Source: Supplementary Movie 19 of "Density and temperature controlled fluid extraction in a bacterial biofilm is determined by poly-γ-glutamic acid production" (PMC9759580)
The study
The authors place Bacillus subtilis cells on MSgg agar, a medium that promotes biofilms, film the first hours of colony growth from below, and test how cell density, temperature and matrix components affect the early colony.

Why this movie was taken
It belongs to a comparison of colonies started with or without a region of high cell density. By its number in the text, this one has an uneven starting deposit, like the dense 'coffee ring' left at the edge of a dried droplet; the even deposits were made by spin-coating. It is a single brightfield view through the agar on an inverted microscope, with no fluorescent marker; grey levels show transmitted light only. The strain, the exact deposition method, the temperature (probably 38 °C), frame interval and scale are not given for this movie, and no label says which side of the line in the first frame is colony or bare agar.

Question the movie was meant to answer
Does the starting distribution of cells affect where changes appear in the young colony, and how they spread, if they do?

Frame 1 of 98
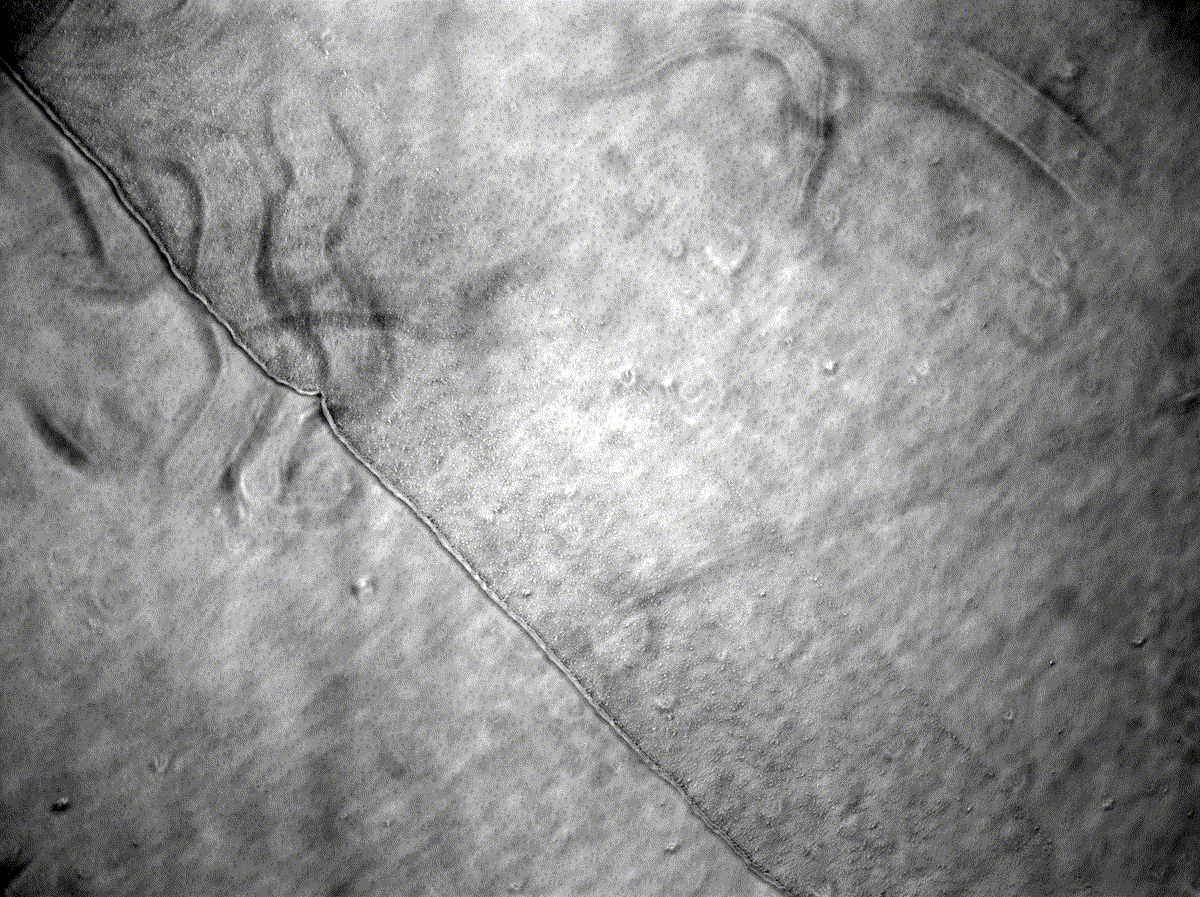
The system is a newly deposited population of Bacillus subtilis on MSgg agar, probably a single sparse layer of cells about to become a biofilm. On this medium, cells normally grow and divide into chains, while some switch on genes for exopolysaccharide and the TasA fibre protein, the matrix that holds them together. Because dividing cells push on neighbours that are stuck to the agar and to each other, pressure can build until a crowded layer buckles or piles up, and crowding also changes local nutrients, oxygen and signals. The experiment asks whether an initially dense zone decides where such changes begin and how they travel.

At this moment the cells have built no visible multilayer or wrinkles. Fine grains, probably single cells or small clusters, lie on one side of the sharp line. They are about twice as common beside it as farther away, and they end at a faint, patchy row of beads beyond which the ground looks as empty as the agar outside the line. I therefore read the deposit as a stripe with bare agar on both sides. The sharp line is its dense rim, probably the coffee ring, where drying pinned and concentrated cells, and the far edge has no such rim; growth confined between the two would test this. The broad, blurred bands cross the line uninterrupted, so they are probably agar or surface relief rather than biofilm folds.

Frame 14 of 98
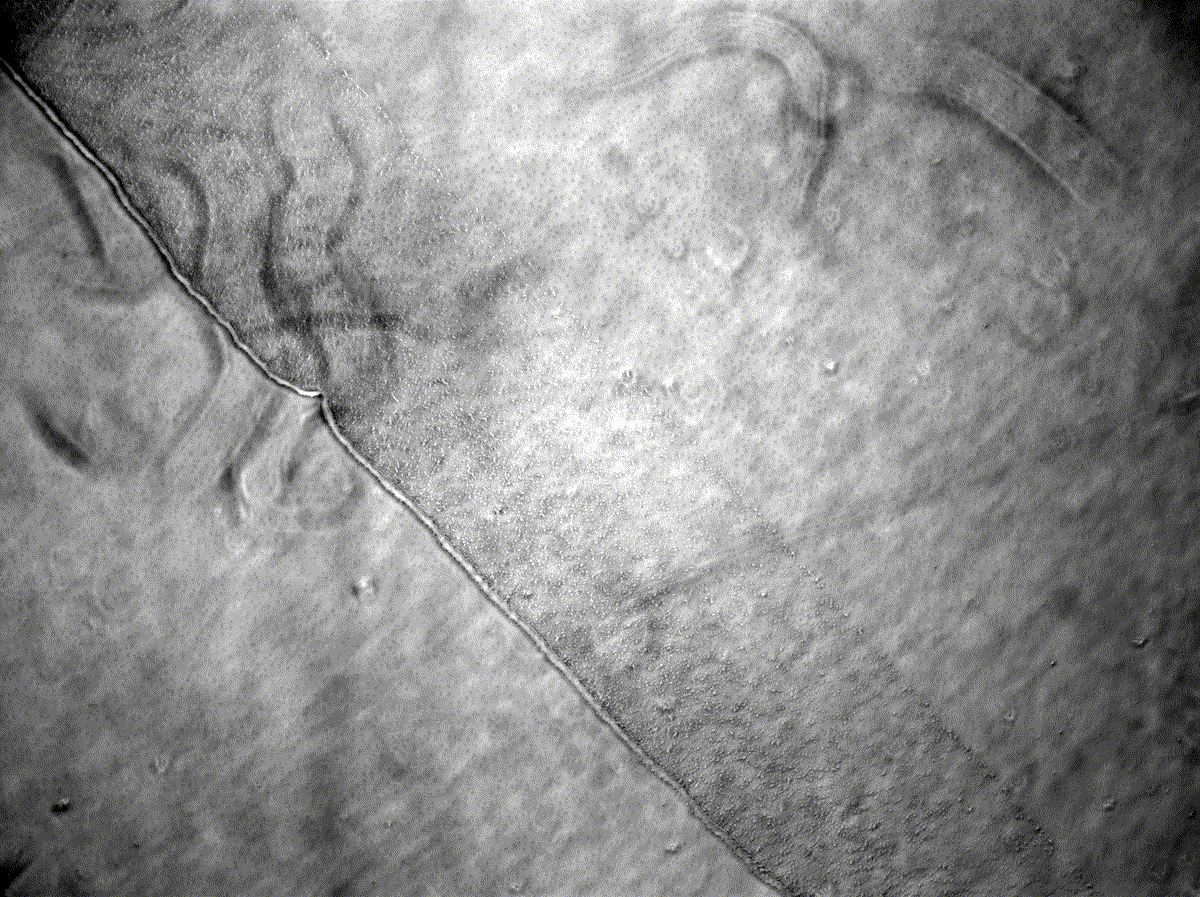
The cells in the stripe have started to grow and divide where they landed. Their fine grains become steadily coarser, sharper and more closely packed, as expected if single cells are becoming chains or tiny microcolonies held in place on the agar. The change is gradual, with no burst or travelling front, and the ground outside the rim stays empty, which supports reading the grainy side as colony. The rim thickens slightly without clearly advancing.

Growth also makes the stripe's far edge clearer: a beaded line of grains runs roughly parallel to the rim. The ground beyond it carries no more grains than the agar outside the rim and gains none, so it is probably bare agar. That makes the narrow rim, not the whole stripe, the likely coffee ring, with a sparser layer behind it that thins toward the far edge. No buckling or second layer is visible, so the cells probably still have free agar to fill before pressure builds. The broad bands have not changed, consistent with agar relief.

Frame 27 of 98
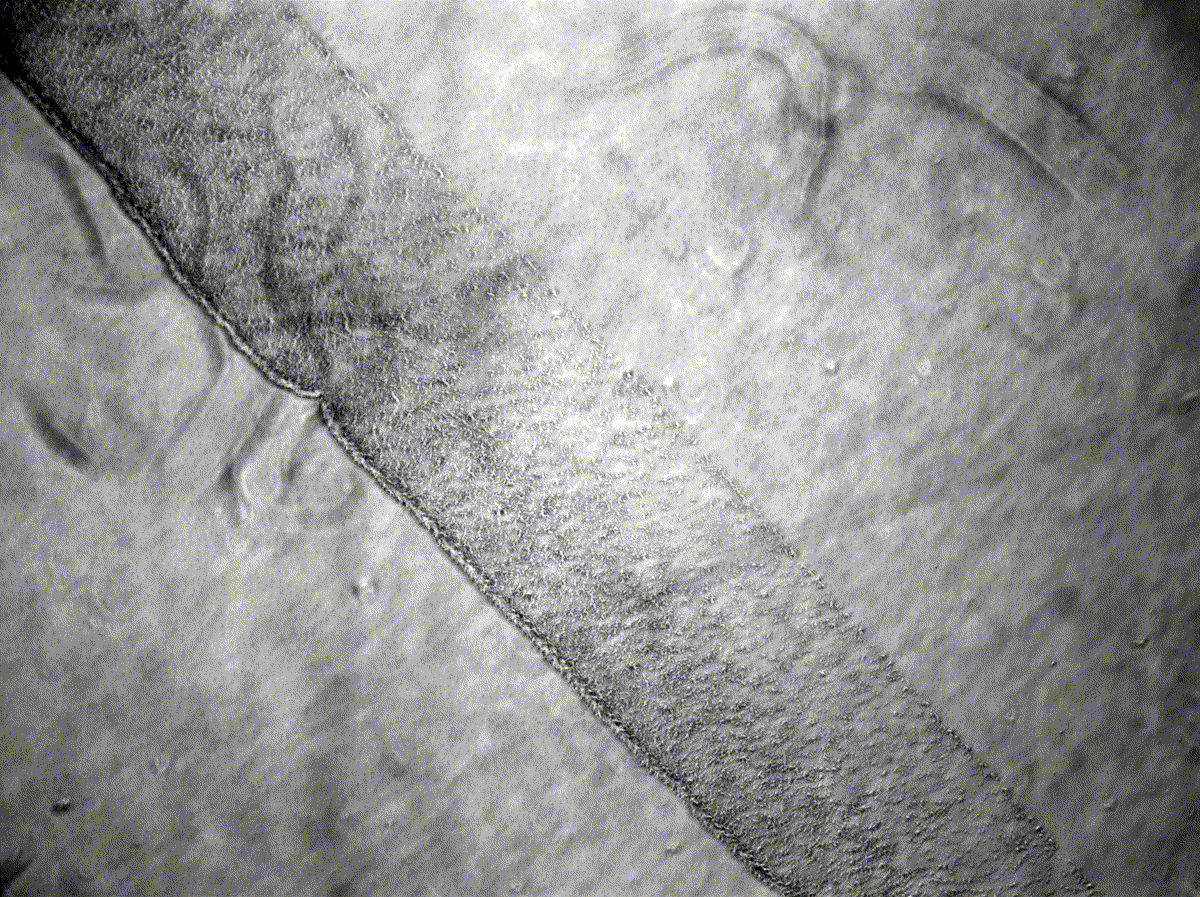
The cells of the stripe are multiplying along its whole length and closing the gaps between them. Their separate grains have become a coarse, nearly continuous mat with short streaks, probably growing chains pressed against one another. The stripe darkens and roughens throughout, without a travelling front, as expected if each cell simply divides where it landed; it stays darker toward the rim, where more cells landed.

The rim cells changed most late in the interval: the smooth bright outline broke into a dark, granular border, lagging at the kink. Cells there are probably crowding and perhaps starting to pile up, though loss of the thin liquid edge could also alter the outline. The colony still has barely advanced onto bare agar.

The far edge is now a beaded line traceable almost end to end, with no thick rim of its own. Beyond it the ground stays as smooth as the agar outside the rim, so the deposit really is a stripe between two bare margins, dense along one side only. No wrinkles have formed.

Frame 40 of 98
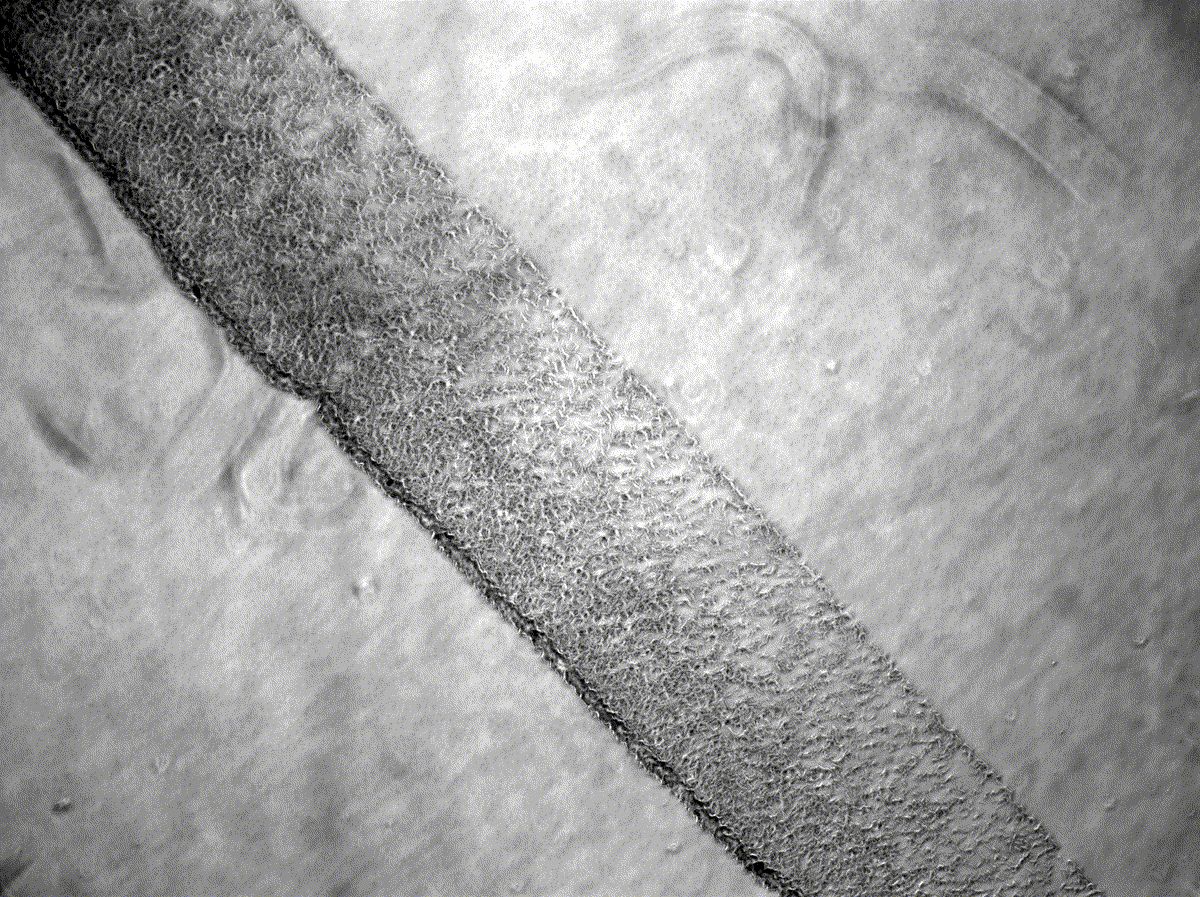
The cells of the stripe have now filled most of the agar between them, and the layer is probably starting to thicken. Growth is steady throughout, but the rim and the half of the stripe beside it become darkest, while the far half keeps pale gaps with short streaks. That gradient matches the denser scatter of grains first seen near the rim, so the starting density still shapes the pattern. Across the stripe, grains have merged into a coarse mesh, probably chains or microcolonies pressed together with light refracted at their borders; some may be overlapping, which brightfield cannot prove.

The rim cells beside the kink have caught up, replacing the last smooth outline with a thick, dark, slightly frayed border. They are probably piling up and pushing just onto bare agar, but without a substantial advance. The broad bands disappear beneath the growing layer and also lose contrast on bare agar, as relief in a settling or drying surface would. The ground beyond the far edge remains bare, and no wrinkles or travelling front have appeared.

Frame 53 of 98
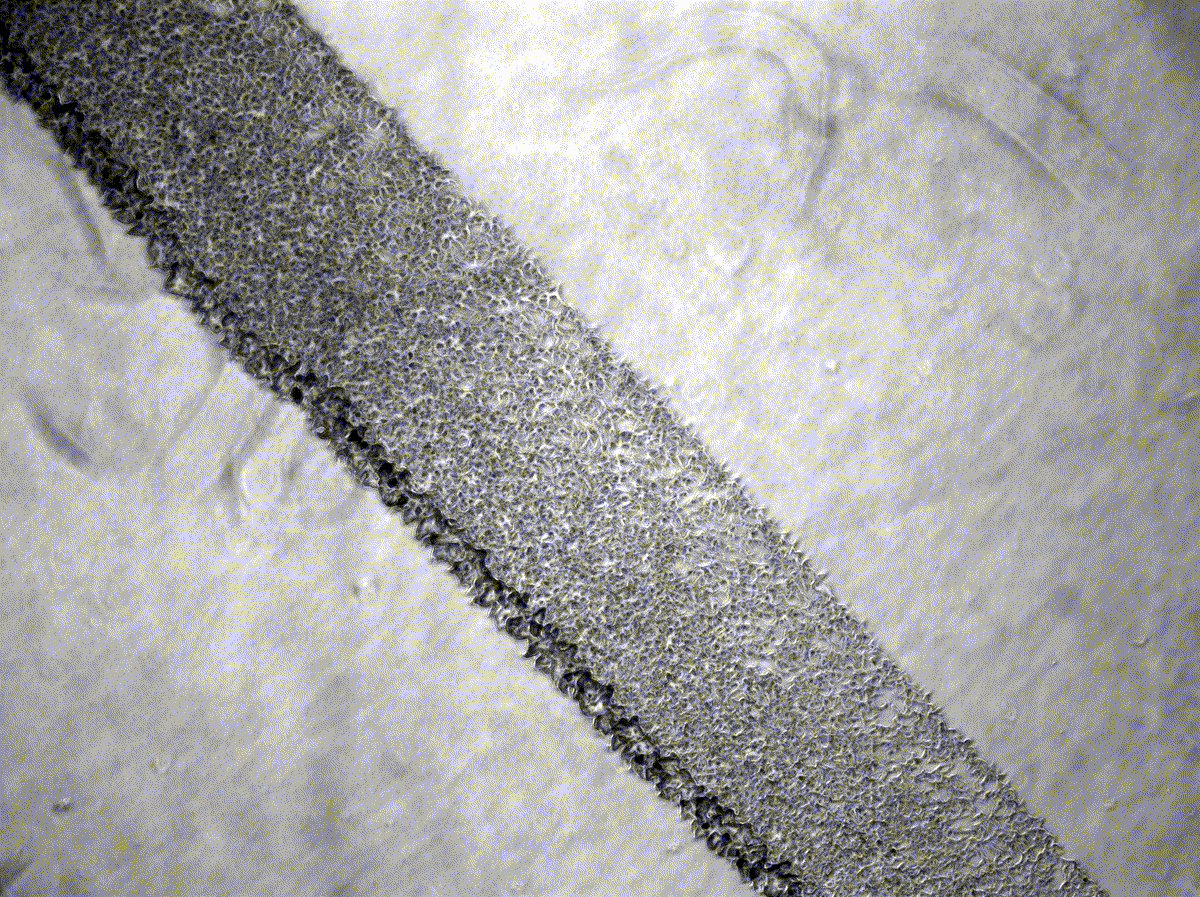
The rim cells are now building much faster than the rest of the stripe. Their thin dark border has become a distinct band of coarse, overlapping-looking clumps, widening steadily and most obviously in the second half of the interval. Probably these are chains and microcolonies stacking into several layers. Fresh nutrients from the agar outside may help, but the far edge also borders bare agar and builds no such band, which points to the rim's denser seeding as the difference. The rim cells also push slightly onto bare agar, blunting the kink, so most new growth seems to go into thickness rather than spread.

Behind the rim, cells have closed most of the pale gaps. The stretched mesh gives way to compact dark grains with bright borders, first in the half beside the rim and later toward the far edge. This could be a spreading change, but sparser cells simply reaching confluence later would look the same.

Cells at the far edge now send short, tooth-like projections, probably chains, onto the bare agar; in other colonies, chains likewise push out from the deposit's outer boundary (PMC9486643). No wrinkles are visible.

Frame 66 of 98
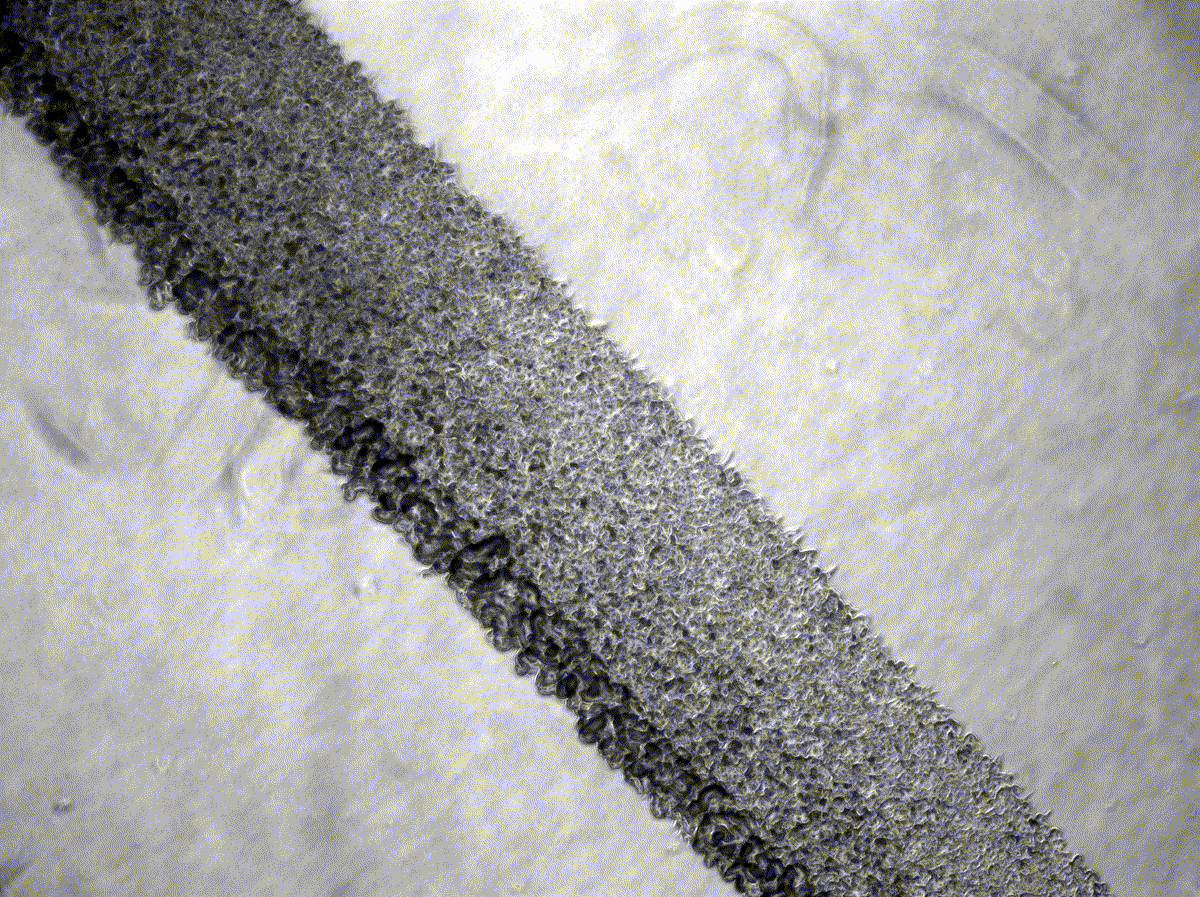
The rim cells are turning their clumps into thick, looping folds, probably bundles of matrix-bound chains that keep lengthening while held in place and so buckle into curves. The dark band has roughly doubled in width, steadily and without a burst. It widens both ways: rounded lobes push onto bare agar, and loops now occupy ground that was fine-grained stripe. This is the first sign of the rim's change moving inward, but its inner edge is ragged, so local maturation of densely seeded cells could explain it as well as a travelling front.

Behind it, the compact grains are coarsening into irregular dark clumps, more strongly toward the rim but also scattered in the middle of the stripe. Cells there are probably beginning to stack too, which suggests that reaching a local crowding threshold matters, not only contact with the rim.

Cells at the far edge send longer spikes onto bare agar, yet the edge hardly advances and builds no thick band, although it has as much fresh agar beside it as the rim. The starting deposit still sets where change begins.

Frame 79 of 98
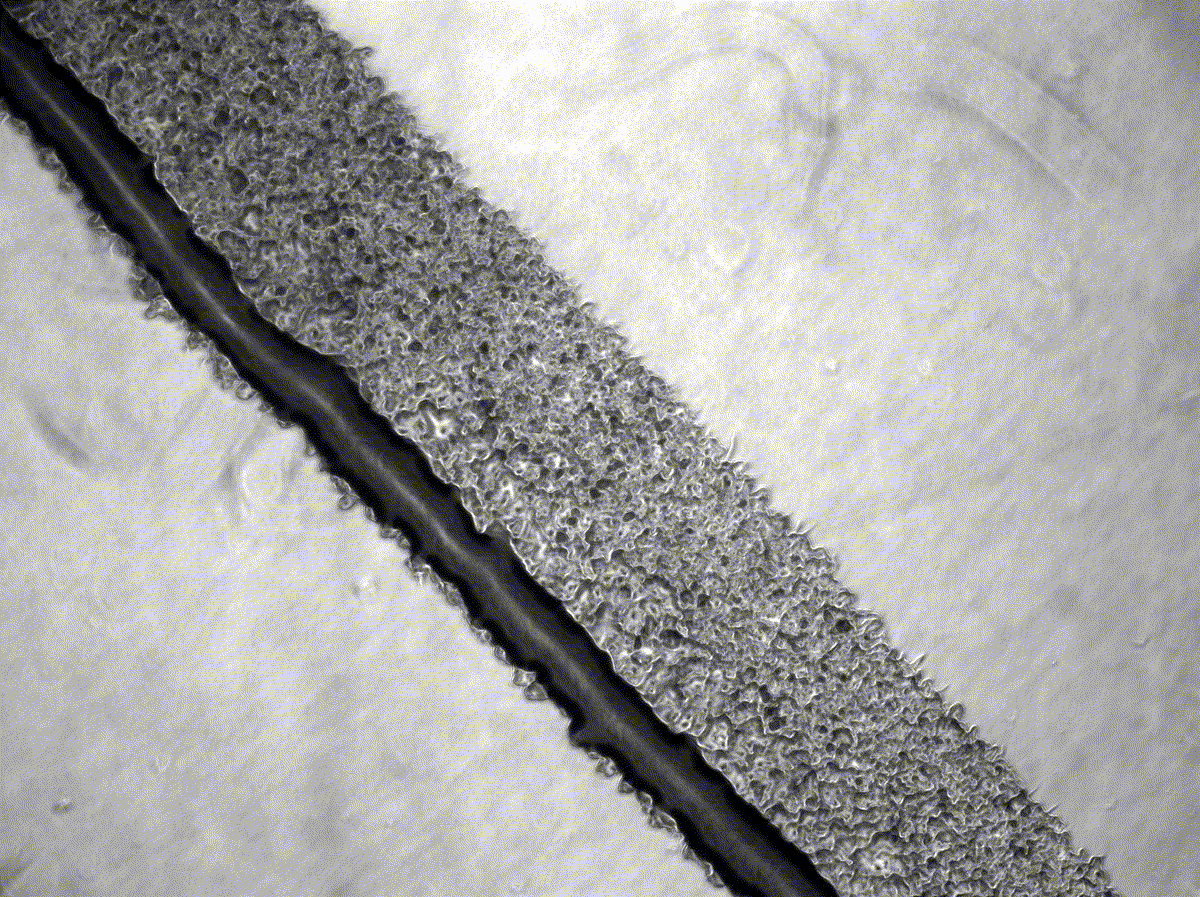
The rim cells have abruptly changed from a pile of loops into one smooth ridge that behaves like a wet, cohesive mass. After slow thickening, the loops rounded into drop-like swellings all along the rim within a few frames (about 70 to 73), then merged end to end by frame 75. The ridge's dark flanks and pale midline suggest a curved surface bending light, so darkness alone does not measure cell number. Probably the cells passed a crowding threshold and their secreted polymers or surfactant drew water from the agar until surface tension could smooth the pile; a labelled companion movie of this study describes such a ring as turning glossy as fluid enters. In a related strain, similar dark, fluid zones need the water-absorbing polymer poly-γ-glutamate, although the common laboratory strain makes little of it (PMC12934947). The loops' disappearance means they were not firmly cross-linked.

Once merged, the ridge grew only about a fifth wider by frame 79. It first swallowed some of the small lobes along its outer side, covering little new agar, and only then began to creep inward. Its inner edge became sharp and nearly continuous, as at a front, and cells just ahead formed coarser, brighter clumps. The far edge, without a dense rim, shows no such change, so the dense rim has set where this transition starts.

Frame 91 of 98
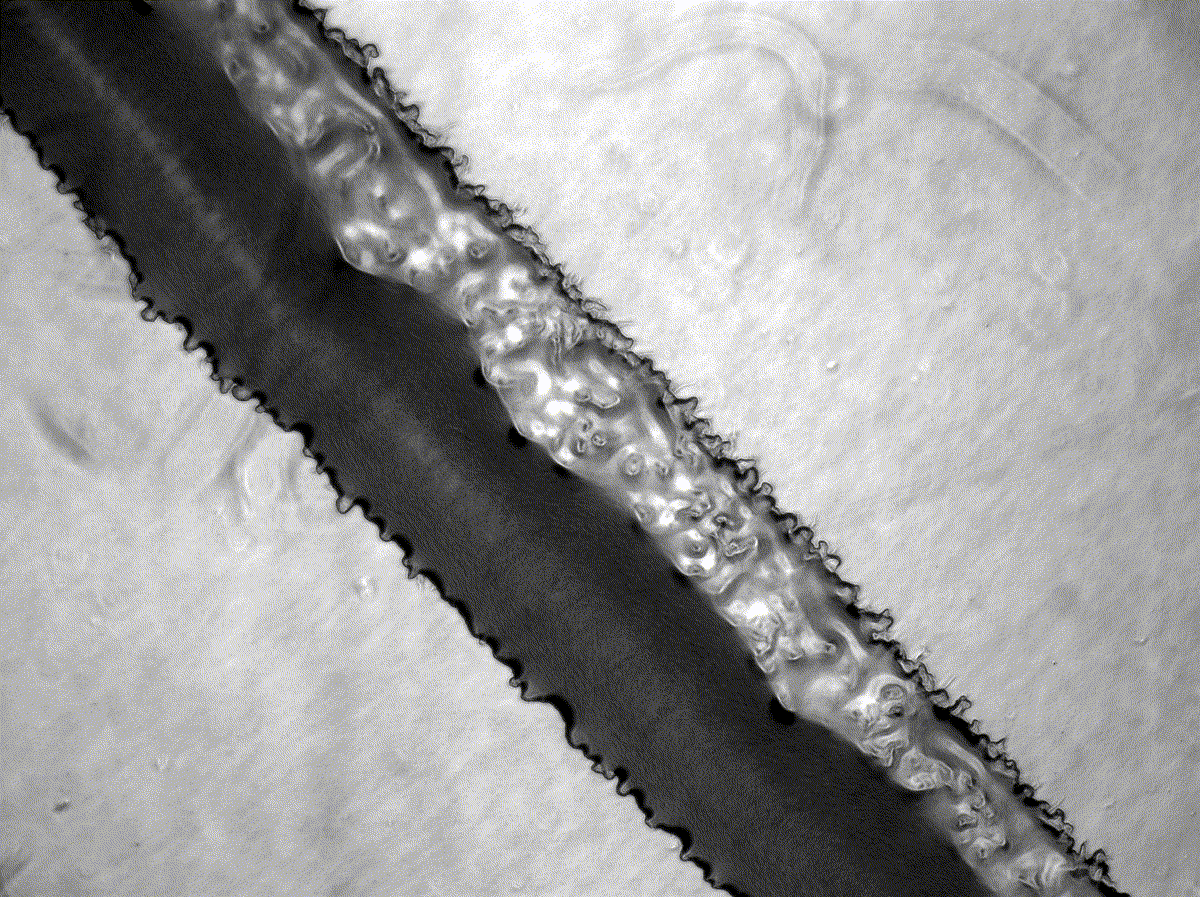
The wet transition is now sweeping inward through the stripe, and the cells ahead of it change in two steps. Beside the ridge, sharp clumps soften into a smooth, lens-like sheet; this bright zone broadens before the ridge takes it over. The front roughly doubles its pace after the first few frames, so the ridge has widened about two and a half times and covers some three fifths of the stripe. Probably fluid drawn from the agar by secreted polymers or surfactant seeps ahead and loosens the clumps, and capillary forces then pull them into the ridge.

Cells farther inward did not simply wait. Their clumps coarsened into loops, and the far edge darkened steadily into a looped border. The loops' sudden sharpness at frame 84 is probably a refocus, since the whole stripe changes look in one frame, but the coarsening and edge darkening continue afterward. Local maturation is therefore probably priming ground that the front then converts.

Most of the small outer lobes have fused into the ridge's scalloped edge. Neither edge gained much bare ground, so the mass is reorganising mainly within the original deposit.

